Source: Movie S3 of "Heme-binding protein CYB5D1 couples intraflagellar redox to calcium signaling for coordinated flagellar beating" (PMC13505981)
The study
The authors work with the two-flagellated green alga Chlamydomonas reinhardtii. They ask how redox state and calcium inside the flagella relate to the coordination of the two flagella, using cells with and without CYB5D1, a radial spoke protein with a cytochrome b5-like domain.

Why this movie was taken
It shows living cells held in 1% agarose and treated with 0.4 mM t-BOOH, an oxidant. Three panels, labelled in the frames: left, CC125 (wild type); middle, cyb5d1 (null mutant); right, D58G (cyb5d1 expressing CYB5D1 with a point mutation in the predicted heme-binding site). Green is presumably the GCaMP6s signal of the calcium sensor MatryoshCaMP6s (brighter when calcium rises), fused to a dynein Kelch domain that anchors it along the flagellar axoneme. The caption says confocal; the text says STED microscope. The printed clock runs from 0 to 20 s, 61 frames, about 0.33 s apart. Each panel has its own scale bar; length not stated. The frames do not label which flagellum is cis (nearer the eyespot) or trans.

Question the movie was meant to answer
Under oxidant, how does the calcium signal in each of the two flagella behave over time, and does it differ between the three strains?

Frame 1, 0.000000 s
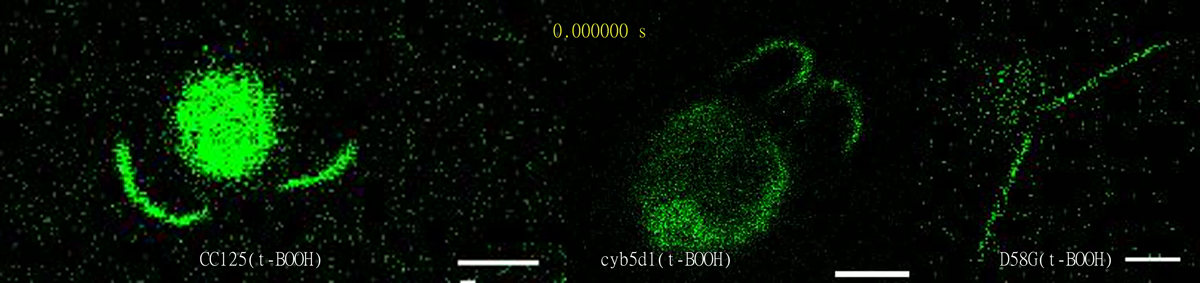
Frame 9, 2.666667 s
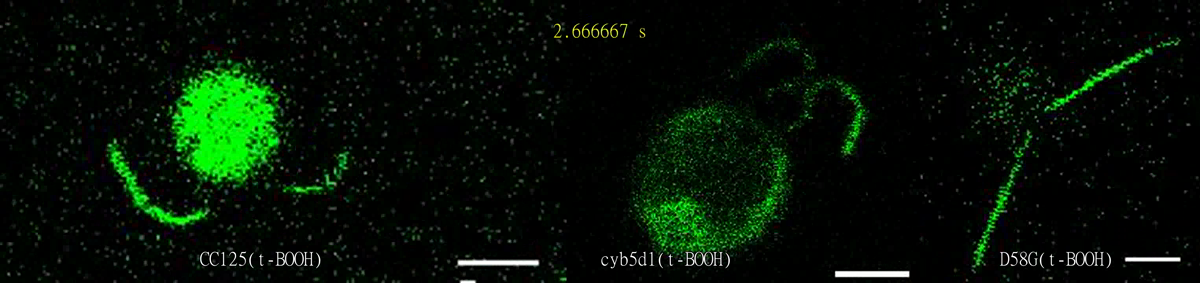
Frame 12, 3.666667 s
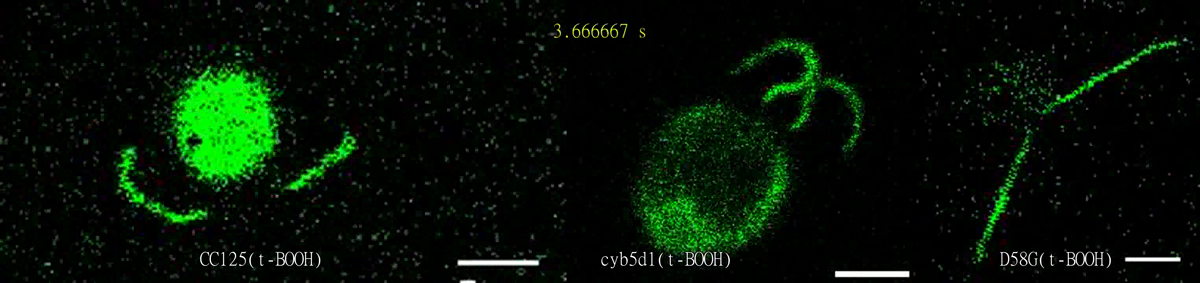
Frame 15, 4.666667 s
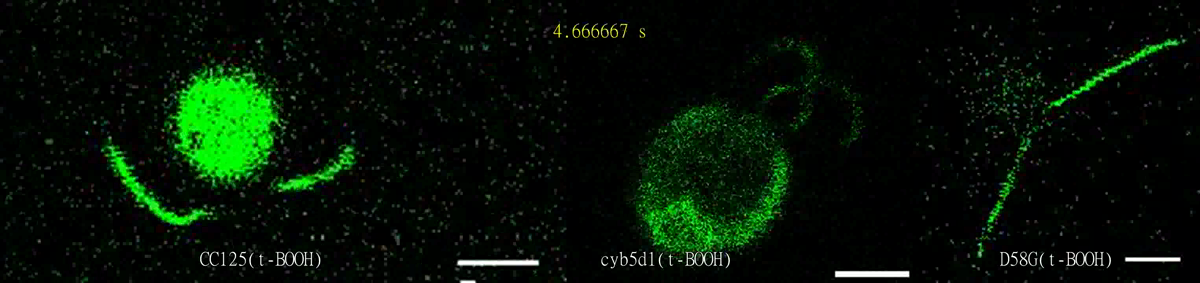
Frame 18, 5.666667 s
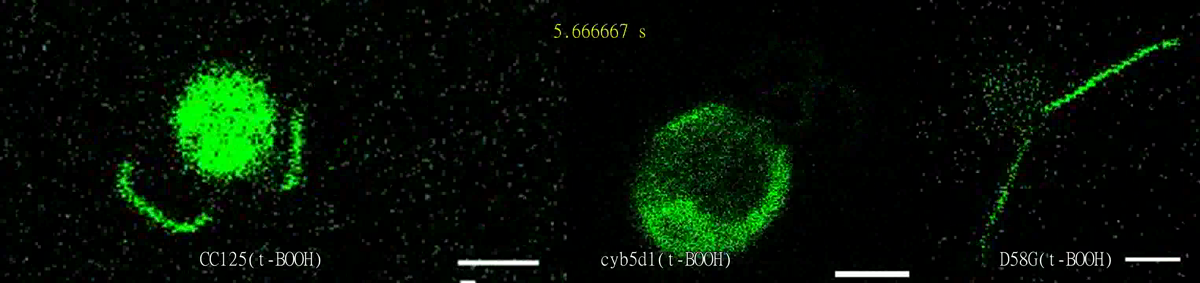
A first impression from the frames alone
The brief tip flash may be a failed beat in one flagellum's own calcium rhythm. Seen in frames: this flagellum's full pulses are spaced about 2.3, 5.0, 2.7 and 3.3 s apart, so one interval is roughly double. The tip-only flash at 6.0 s falls inside that long gap. Counting it gives about 2.3, 3.0, 2.0, 2.7 and 3.3 s, a loose rhythm near 2.7 s. Inference: each flagellum may run its own relaxation oscillator, and at 6.0 s calcium entered near the tip but did not spread along the axoneme. The earlier notes treat the flash as an isolated local event. There are few events, and a tilt bringing the tip into focus remains possible.

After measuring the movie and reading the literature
A flagellar calcium pulse that failed to spread
In one mutant alga, a calcium flash lit only the end of one flagellum and died without spreading, and three similar local flashes occurred in two other mutant cells, but the idea that such a flash is a missed tick of the flagellum's own clock was tested and not supported.

What could not be tested comes first. The movie has no calcium-insensitive channel, Fig. 6B was unavailable, and wild type was not measured. The rhythm idea could be tested, and it was not supported.

In the cyb5d1 cell under oxidant, the right-hand flagellum lights along its length five times, at 0.67, 3.0, 8.0, 10.67 and 14.0 s on the printed clock. At 6.0 s only its last 15% or so brightens, about fifteen-fold, and it is still tip-only in the next frame while middle and base stay dark. Its width and decay match those of the tip during full pulses. The first reader's observation is right, for one flash in one flagellum.

Optics could mislead. The cell body brightened just before, so focus or tilt moved. Yet the resting middle of the flagellum was no dimmer than before later, complete pulses, and the body resembled its later image when a pulse showed from base to tip. I leave this rival 15-20%.

Scan timing is a second trap. In four straight flagella, 7 of 7 partial onsets lit the lower part of the image, whether that was tip or base. Such frames say nothing about where pulses begin, and an earlier claim of mine that start sites vary is withdrawn. The flash survives, because scanning cannot give two tip-only frames. So does one distal start of a full pulse in this flagellum: at 3.0 s the far limb led the near limb in the same image rows. The other pulses give less or no sign of it.

Local rises that died also occurred three times in two other mutant cells, at base or middle (Movies S5 and S6); none was a strong tip flash. Whether any of the four is a failed pulse, or a separate local event, is inference.

The clock fails. Inserting an event elsewhere in the long gap evens the rhythm as well in a third of positions; pooled phases look random (35%); intervals without flashes are irregular too. No right-hand pulse follows in the last 6 s, perhaps through defocus. The clock itself is doubtful: 3 fps printed, 5.22 fps in the SI.

The paper counts whole-flagellum spikes; SI Fig. S10 plots two local rises without comment, and Fig. S11 reports synchrony only. Loosely regular spiking in each flagellum is published (PMC9891718), and abortive calcium waves are known elsewhere (PMC4300085). What remains is a small, plausible new case: local flagellar calcium rises that do not spread. Fast two-colour line scans of still wild-type and mutant flagella would decide it.

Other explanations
(A) Focus or tilt brought only the tip into view: about 15-20%. For: body brightness peaks one to two frames before; both flagella are dim. Against: frame 19 body image resembles frames 33-36 (r 0.958-0.966), when a pulse showed from base to tip; no xy shift; the resting middle is no dimmer than before other pulses; about 15-fold jump in one frame, then calcium-like decay. Body image similarity is narrow-ranged (most pairs above 0.93) and only a proxy.

(B) Slow-scan timing: under 3% for the flash, because frame 20 is also tip-only; likewise the S5 and S6 base flashes light the upper part, opposite to the scan effect. But it explains 7 of 7 partial onsets elsewhere.

(C) Independent local event (leak, agarose contact, membrane shedding), not a failed pulse: about 30%, not excluded.

(D) Missed tick of each flagellum's clock: about 10%; tests above. For: S6 frame 77 lies inside a 53-91 gap. Against: in S5 left, the base rise at frame 12 is followed by a full pulse two frames later, a quick retry rather than a skipped beat.

(E) Coupled flagella instead of independent ones: 4 of 5 left pulses follow a right pulse by 0.67-1.0 s; the order reverses only after the flash. Circular-shift fraction 0.16: not significant. A sixth left pulse (frame 54) had no right partner. SI Fig. S11 reports roughly 58% synchronised spikes for cyb5d1 in t-BOOH (read from the bar).

(F) Compression or display artefact: very unlikely given size and persistence.

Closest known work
Nearest opened: PMC9891718 (Ishikawa et al. 2023, passages): axoneme-anchored GCaMP kymographs in Chlamydomonas; spike pattern varies between flagella and over time, is more regularly spaced than Poisson, and is uncorrelated between the two flagella. That already covers 'own, loosely regular rhythm per flagellum'. Not seen in the passages read: spikes that stay local. What is left as new is only the local, non-spreading rise in a flagellum.

PMC13505981 (source, opened): same recordings, whole-flagellum spikes and synchrony.

PMC5111745 (Bickerton et al. 2016, opened): cites Collingridge et al. 2013 (not opened) for rapid elevations in each flagellum independent of the other; spreading waves described in the cell body.

PMC4300085 (Guisoni et al. 2015, opened): model of puffs, abortive and propagating calcium waves from IP3-receptor clusters. Same idea of ignition without spread; different compartment and channels.

PMC3555763 (search result only). The Collingridge paper could contain local flagellar rises; not checked.

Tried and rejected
Regular rhythm: insertion test 4 of 12; pooled phase test 35%; both fail to support it. Start-site variation across movies: claimed in my first draft, now dropped, because 7 of 7 partial onsets follow scan direction. S2 loop frame 45 as a repeat: dropped on viewing. Coupling by circular shift: 0.16, inconclusive. Focus: correlation, xy shift, profile width and resting visibility weaken it but do not remove it. Automated local-event detector: D58G hits are mostly noise, S4 and late S2/S5 hits are movement, S6 frame 88 is weak and not viewed; none counted. Reference fluorophore absent. Fig. 6 unavailable. Wild type not measured.

